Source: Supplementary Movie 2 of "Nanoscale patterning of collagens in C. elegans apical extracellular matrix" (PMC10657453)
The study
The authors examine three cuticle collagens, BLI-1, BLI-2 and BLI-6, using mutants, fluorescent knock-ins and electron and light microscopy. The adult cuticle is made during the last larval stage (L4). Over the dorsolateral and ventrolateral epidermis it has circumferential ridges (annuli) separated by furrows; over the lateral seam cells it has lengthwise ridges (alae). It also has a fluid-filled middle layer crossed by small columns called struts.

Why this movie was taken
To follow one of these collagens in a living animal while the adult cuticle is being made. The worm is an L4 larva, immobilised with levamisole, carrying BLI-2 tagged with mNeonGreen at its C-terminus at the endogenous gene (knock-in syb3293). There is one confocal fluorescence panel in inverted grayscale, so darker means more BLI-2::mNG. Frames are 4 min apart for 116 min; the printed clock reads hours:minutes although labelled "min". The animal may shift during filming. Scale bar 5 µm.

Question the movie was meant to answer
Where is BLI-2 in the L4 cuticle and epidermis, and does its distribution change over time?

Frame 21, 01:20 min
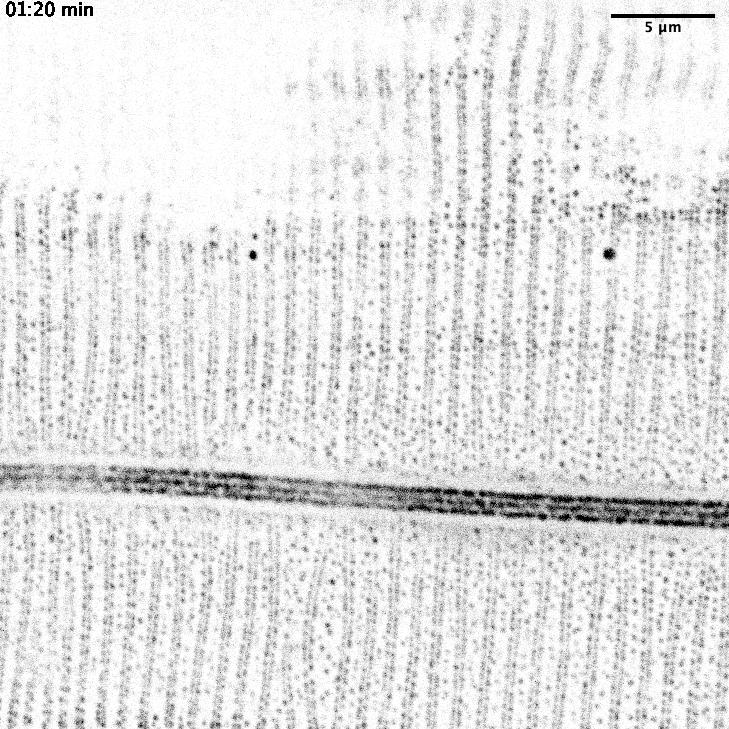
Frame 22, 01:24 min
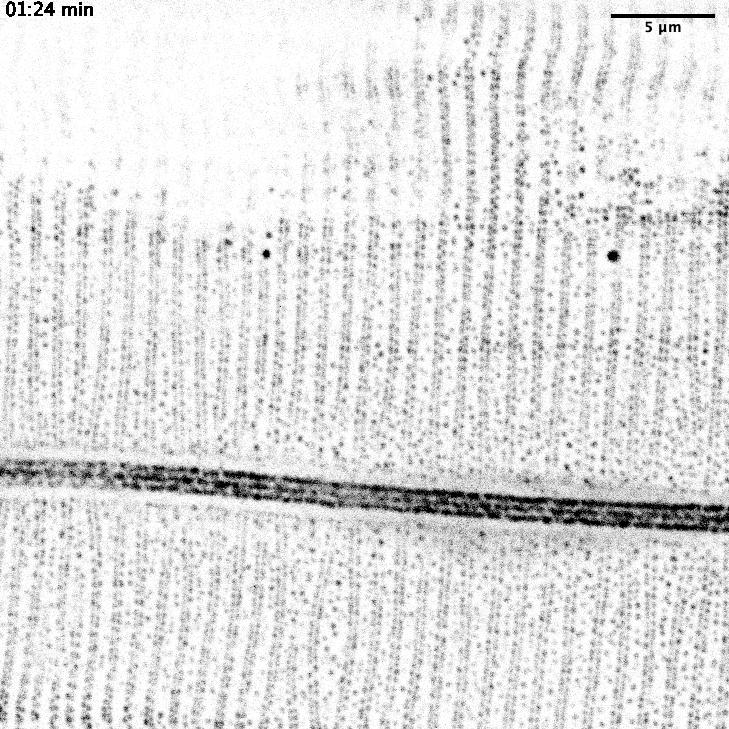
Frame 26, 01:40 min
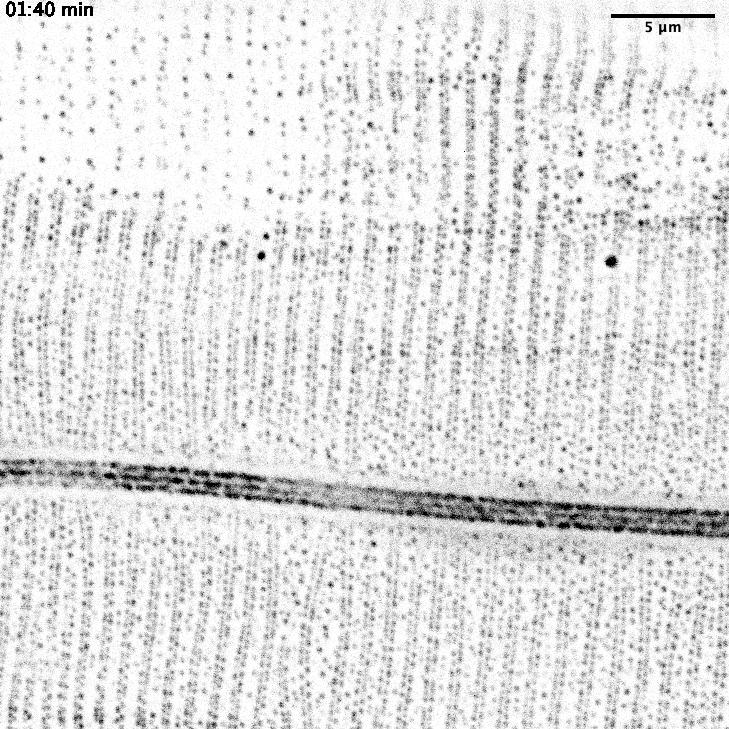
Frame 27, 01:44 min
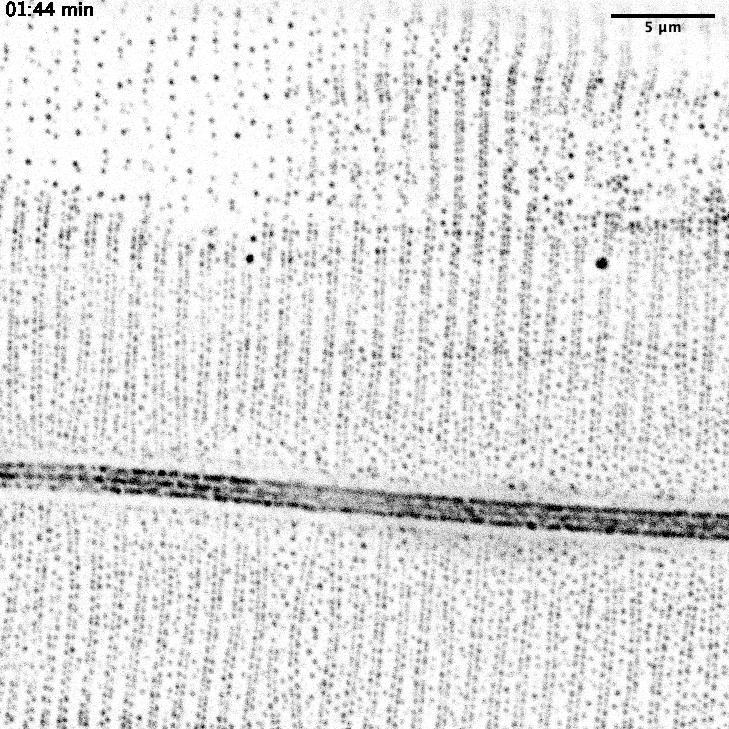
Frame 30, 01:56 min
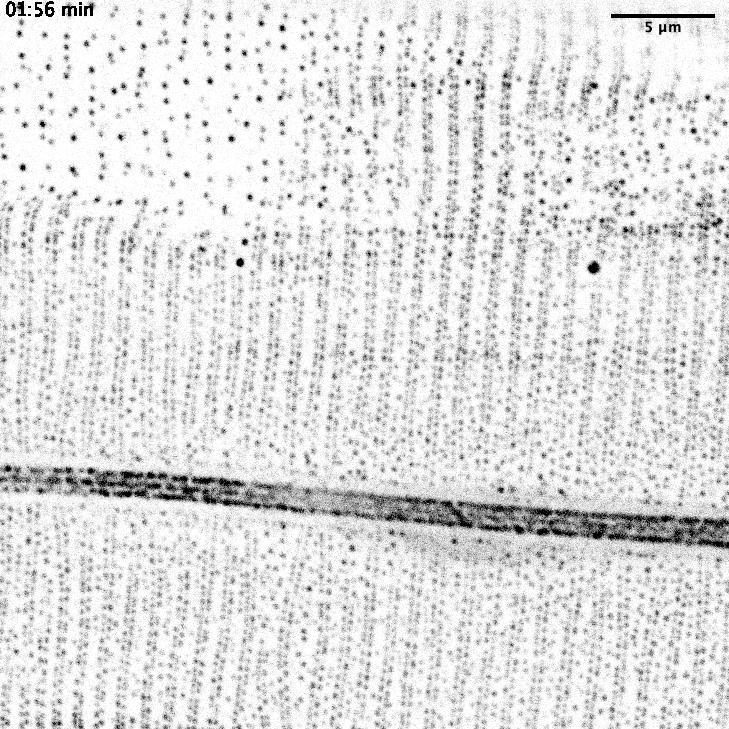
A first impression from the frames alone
A late, rapid and nearly synchronous wave of BLI-2 puncta in an epidermal territory that had stayed blank for over an hour. Seen: this territory carries only very faint stripes until about 01:24. Puncta then appear on the stripe register over about 16 min, after which few new sites are added and the existing ones strengthen to the end. They are sparser and individually stronger than puncta elsewhere, in about one broken row per annulus, with little stripe signal left between them. Neighbouring epidermis took over an hour to build up its puncta. Inference: nucleation is followed by growth from a limited pool, so few sites become large. This would be strut assembly delayed and rescaled by the underlying territory, perhaps epidermis over muscle. Caution: the densest seam stretch loses its middle strand over roughly the same interval, so a slow roll or depth change of the animal could contribute.

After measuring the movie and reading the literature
Late, sparse collagen dots fill a blank patch
In one worm building its adult skin, a patch showed almost none of the collagen BLI-2 for about 80 minutes and then, within about 20 minutes, gained a lattice of dots about a third as dense as its neighbours' but individually brighter.

The adult worm cuticle is pinned together by small columns, struts, which contain BLI-2. In this movie most of the cuticle builds BLI-2 dots gradually out of stripes for over an hour. One territory does not. About 15 µm from the seam, behind a sharp stepped edge, no dots were detected in 18 of 18 early frames, while 3 of 3 neighbouring windows had detections from the start.

Then dots appear: 47 of 54 sites start between 01:28 and 01:40. The count levels off at about 55 while the dots strengthen. They are 28-39% as dense as their neighbours and carry about 1.7 times the signal each.

The main doubt is depth. One plane was selected from each stack, and the other planes are not available. The seam also dims between frames 22 and 26, exactly during the wave, most strongly at one position, and the y-width of the new dots is not constant. Against a focus effect, neighbouring dots keep their x-width, gaps darken less as dots strengthen, and early site ranks do not predict final ones. The last two rest on weak signals. Real, late assembly is favoured at about 0.6.

The proposed limited pool is not supported. Total signal roughly quadruples from its lowest level and is still rising. Sites that start earlier end brighter, but a fixed threshold would partly produce that. Few seeds with continuing supply is the better description; what sets their number is untested. The start is only roughly synchronous, and no clear front from the lateral edge was seen.

In Movie 1, of BLI-1, a sharp-edged pale zone also fills late (1 of 1), but with stripes and dense dots spreading by about 10 µm in 35 min. The sparse lattice does not repeat (0 of 1).

The paper describes fast punctum formation, brighter dots over muscle, larger dots lying further apart, and BLI-6 spreading into dorsoventral cuticle, with similar dark stepped patches. Muscle below this territory is therefore plausible, but unmarked. Left as new is the delayed, sparse, bright BLI-2 lattice, in one animal. If it lies over muscle, it does not match the statement that spacing is similar there and over the ridge. The authors judged this movie too unsteady to quantify single puncta consistently. The original stacks, and new animals with a muscle marker, would decide it.

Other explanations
1. Chosen focal plane or local surface height (about 0.3). For: one plane selected from each z-stack, z PSF 630 nm, a moving animal, and seam dimming at frames 22-26 in step with the wave. Against: stable neighbours, falling gaps while cores rise, changing ranks, and 18 of 18 early frames without puncta. Not excluded.

2. Whole-animal roll (about 0.03). For: the same seam dimming. Against: deposits and edge keep their relation, and seam profiles at x=600-690 keep their strands.

3. Display scaling or bleaching (about 0.02). Against: global mean stays 27-33 and neighbours are flat.

4. A front spreading from the lateral edge as sole cause (about 0.05). For: onset-position correlations, Movie 1's front. Against: strips rise together and the near-edge strip stays lowest.

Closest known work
Nearest: PMC10657453 (the source, opened). Same: fast punctum formation, brighter puncta over muscle, larger means further apart, BLI-6 spreading from lateral to dorsoventral cuticle. Left as new: the hour-long delay and late sparse bright lattice of BLI-2 in one bounded territory.
PMC11304992 (review, opened): epidermis over muscle is thin and hemidesmosome-rich; no regional strut timing in the passages read.
PMC11529277 (opened): epicuticlins at adult struts; no regional timing in the passages read.
PMC13225626 (opened): mentions strut phase separation only.
PMC10010689 (abstract only): lateral versus dorsoventral epidermis differ in attachment.
PMC10538796 (abstract only): collagen secretion in the first cuticle.

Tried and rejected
A shift-limited alignment slipped between frames 28 and 30 and gave a false step in site intensity; its site traces and onsets were discarded and replaced by chained patch matching. Neighbour site traces in a check were not used, since alignment was tuned to the blank patch. Movie 1's front was first measured with a relative threshold that failed at frame 11, then with a fixed threshold and tracked deposit; that deposit is faint before frame 17. 'Earlier sites end brighter' was dropped as evidence for a limited pool because it is partly circular. Gain 3 hid the faint stripes.

